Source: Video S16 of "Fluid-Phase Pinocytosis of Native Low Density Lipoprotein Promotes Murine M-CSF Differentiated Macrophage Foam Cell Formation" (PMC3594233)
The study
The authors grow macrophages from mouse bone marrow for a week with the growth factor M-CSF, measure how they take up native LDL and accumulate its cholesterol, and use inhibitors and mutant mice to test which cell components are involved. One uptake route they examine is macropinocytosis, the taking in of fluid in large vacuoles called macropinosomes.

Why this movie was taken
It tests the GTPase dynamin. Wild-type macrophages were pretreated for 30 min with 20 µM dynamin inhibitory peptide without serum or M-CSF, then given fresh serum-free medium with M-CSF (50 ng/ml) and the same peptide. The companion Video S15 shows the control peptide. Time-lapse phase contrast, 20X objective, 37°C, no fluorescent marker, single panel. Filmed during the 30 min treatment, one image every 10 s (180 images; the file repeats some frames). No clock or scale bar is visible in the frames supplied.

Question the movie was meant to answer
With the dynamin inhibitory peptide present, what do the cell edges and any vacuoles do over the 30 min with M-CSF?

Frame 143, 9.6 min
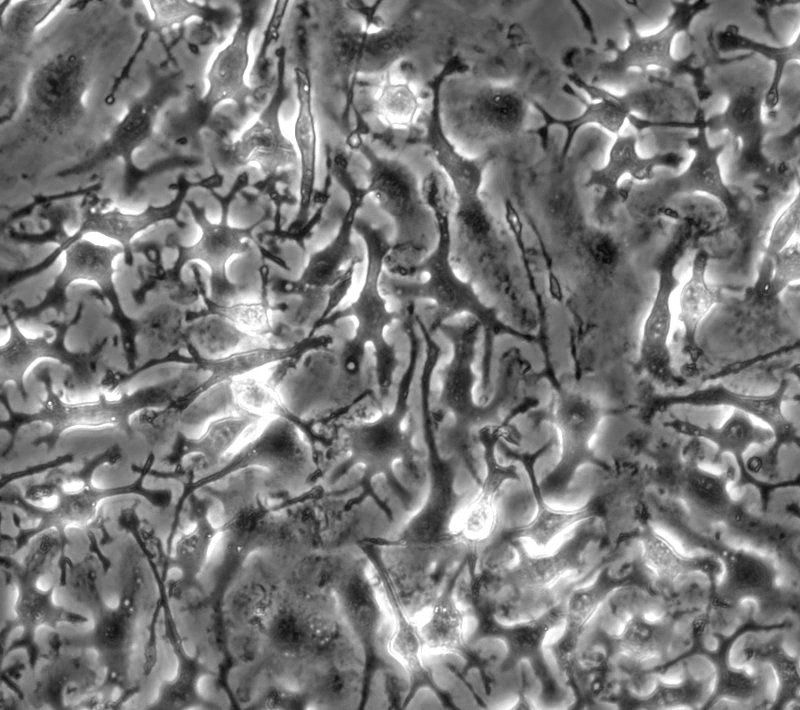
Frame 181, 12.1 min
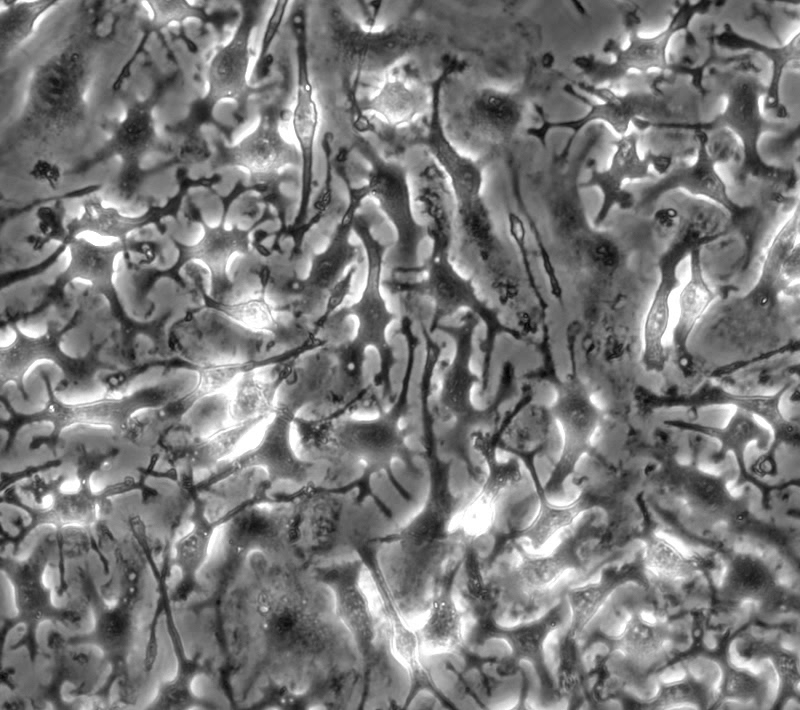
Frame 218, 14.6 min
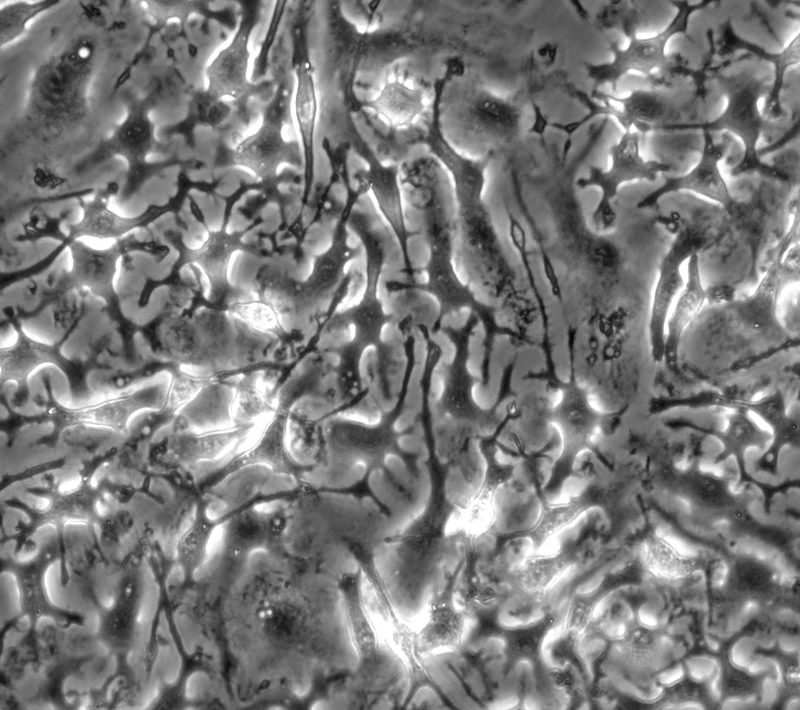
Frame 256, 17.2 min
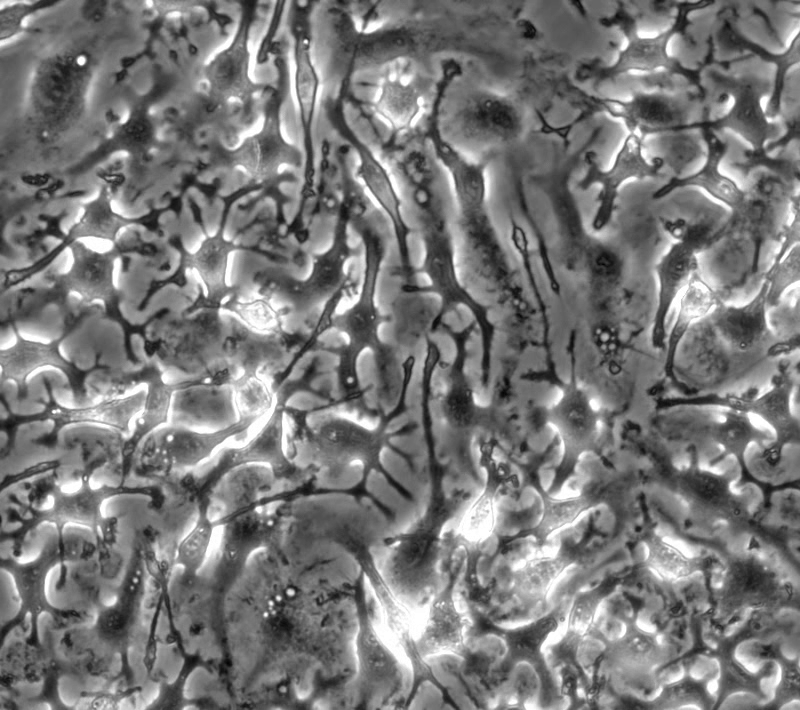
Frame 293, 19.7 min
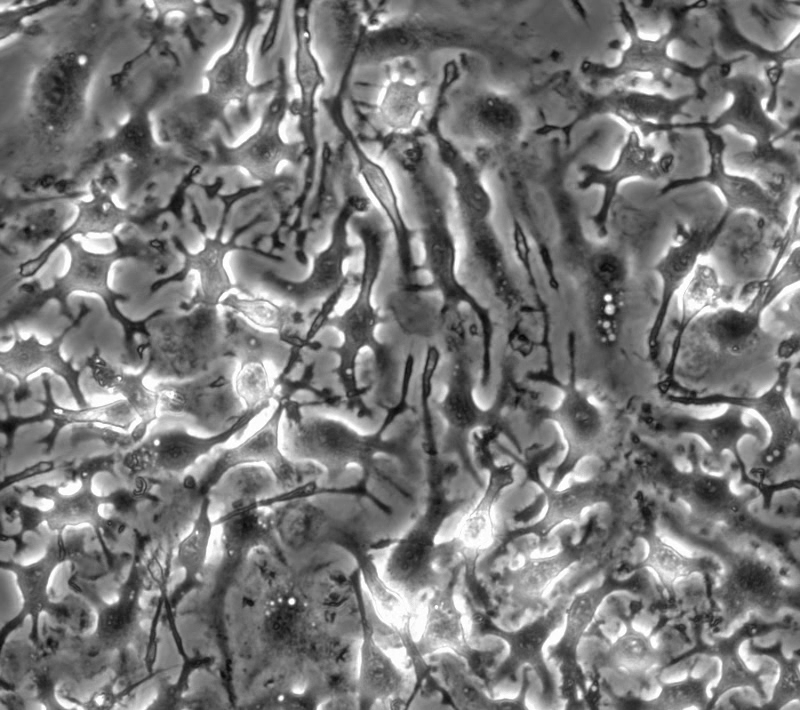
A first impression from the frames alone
Some macropinocytic cups may stall for minutes, neither closing nor collapsing. Seen: at three arm tips a dark-rimmed loop or bright-centred curl stays recognisable for about 4 to 5 min. It does not become a round, shrinking, inward-moving body. The first one ends as a flattened dark tip. Productive folds in this movie go from fold to round body in about 0.5 to 1 min, and most ruffles turn over within half a minute. The notes describe cups that reopen, but not this long-lived intermediate. Inference: a cup held at the closure step is what a partial scission defect could look like, and it would reconcile vigorous ruffling with scarce vacuoles. Alternatives are a folded but inactive arm tip, repeated re-formation of a loop at one site, or normal behaviour without peptide.

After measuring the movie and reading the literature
Long-lived loops at macrophage arm tips
In the one movie with dynamin-blocking peptide, 25 tracks at roughly 19 arm-tip sites show a dark-rimmed loop lasting 3 to 11 minutes without becoming a vacuole; 0 to 5 such tracks were found in each of four control movies, and the movies cannot show whether the loops are half-closed drinking cups or, more likely, flat or folded arm ends.

Macrophages drink by raising membrane folds that close into vacuoles. The first reader saw three arm tips holding a dark-rimmed loop for minutes and suggested cups stalled before sealing. The deciding tests, whether a loop is open to the medium and whether density-matched or replicate fields show the same excess, cannot be run on these files. Cause and mechanism are therefore untested.

What is seen: all three loops are real. The file holds 180 unique images with negligible drift. At every unique frame and by an automatic tracker, the first lasts 6.0 to 12.8 min, the second 21.7 to 29.2 min, and the third is clear for about 2.5 min. The first fades and reopens; the third follows a collapsed loop; the second is nearly continuous. None became a round vesicle. Shuffling frame order removed all long tracks (61 to 0).

Sorting long tracks with movie identity hidden gave 25 of 61 tip loops in S16, probably about 19 sites, against 2 of 69 in control peptide, 5 of 35 in DMSO movie S1, 1 of 31 in S9 and 0 of 40 in S5. Long tip loops thus do not need the inhibitor, but were much commoner in this one peptide movie. In a small blind sample, about 32% of S16 tip loops lasting over half a minute reached 3 min, against 7% in S15, so the reader's refutation test was not met.

The excess does not establish stalled cups. Each condition is one field, S16 has about 1.5 times the arm-like ridge length of S15, controls differ among themselves, and one scorer was imperfectly blind. Hollow outlines also run along arm shafts, and loop centres are usually dimmer than vesicles. Free ruffle rings mostly lasted a minute or less in both movies, within a sample capped at 3 min. Against my reading, tip loops are enriched far more than shaft slits, slits were rare in dense controls, the longest DMSO loop later looks like a shaft slit, and the first loop is briefly bright. I infer flat or folded arm ends, about 60%; stalled cups about 15%.

The paper reports only that the peptide inhibited macropinocytosis and cut cholesterol accumulation by 37%; Figure 7 does not show the peptide. The nearest paper opened describes ruffles that fail to seal and quickly shrink under a PI3K inhibitor. What is left as new is descriptive: loop persistence and an excess in one movie.

Verdict: persistence confirmed; stalled-cup reading undecided.

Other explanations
1. Stalled macropinocytic cup from partial dynamin block (about 15%). For: 25/61 v 2/69 long tracks (Fisher p=4e-8), v S1 5/35 (p=0.007), v S9 1/31 (p=6e-5), v S5 0/40. These p values are too small because tracks share arms and each condition is one field. Rough blind sample of tip loops of 0.5 to 3 min: 10 of 75 in S16 and 4 of 75 in S15, giving about 52 and 25 in all, so the share reaching 3 min is about 32% v 7%; this goes against the reader's refutation test. Against: loops in undrugged cells, slits in arm shafts, dim centres, no evidence of an opening.
2. Repeated re-formation at one site (about 15%). For: A dips and recovers; C's first loop collapses before the second opens. Against: B is nearly continuous for 7.7 min.
3. Sealed vesicle parked in the tip (about 5%). For: A's two bright moments. Against: elongated, changing outline and no rounding.
4. Optical or detector artefact (about 5%). Against: visible by eye and no long tracks after shuffling. Phase shading may still exaggerate rims.
Confounds for the S16 excess: crowding and arm number. Dark-ridge length is 6,531 to 8,027 px in S16 v 4,281 to 5,087 in S15, about 1.5 times, too little to explain 25 v 2 alone; it was not measured in S1, S5 or S9. Controls also differ among themselves (S1 5, S5 0).

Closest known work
Nearest, passages opened: PMC8355319, lattice light-sheet of macrophages. With LY294002, ruffles continue and appear to close but retract and form no organelle. Same: ruffling with failed sealing. Differs: the failed structure quickly shrinks, is a ruffle, and dynamin is not tested.
PMC4310286 (passages opened): cups without a PIP3 spike could not close and disappeared. Same cell type and M-CSF; differs in outcome.
PMC8203412 (abstract only): in RAW264 cells, photoactivated Rac1 induces cups that do not complete until Rac1 is switched off. Held cups are thus known in principle; cause and cell line differ.
PMC4396812 (abstract only): dynasore has dynamin-independent effects; relevant only to S10.
PMC3594233 (source, opened): inhibition by the peptide, no lifetimes.
Five searches found no report of long-lived loops at macrophage arm tips under dynamin inhibition. What is left as new is descriptive: persistence of tip loops and their excess in one peptide movie.

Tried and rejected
First ring detector: hundreds of false rings per frame, replaced. Raw lifetime comparison: share of long tracks equal (13.6% S16 v 13.0% S15), but it mixes S15 vesicles with S16 loops, so it neither supports nor refutes. First blind sheet unreadable (integer overflow), redone. One detection run gave no output, repeated. 
Scoring limits: one scorer; background texture hints at the movie; loops A to C were already known to me. Of 15 S16 tracks shown again in the second sheet, at least 2 appear to have been classed differently (other to tip loop; vesicle to slit), matched by eye; the count of 25 uses the first scoring. Two S1 tip tracks, (287,224) and (287,244), are probably one arm. Free-ring lifetimes are capped at 3 min by the sample, and 9 long S16 tracks against 3 in S15 were irregular 'other' objects, so rare long ruffle rings are not excluded.
My earlier report said 'not supported' and counted six searches; after this check the verdict is 'cannot tell' and the count is five.

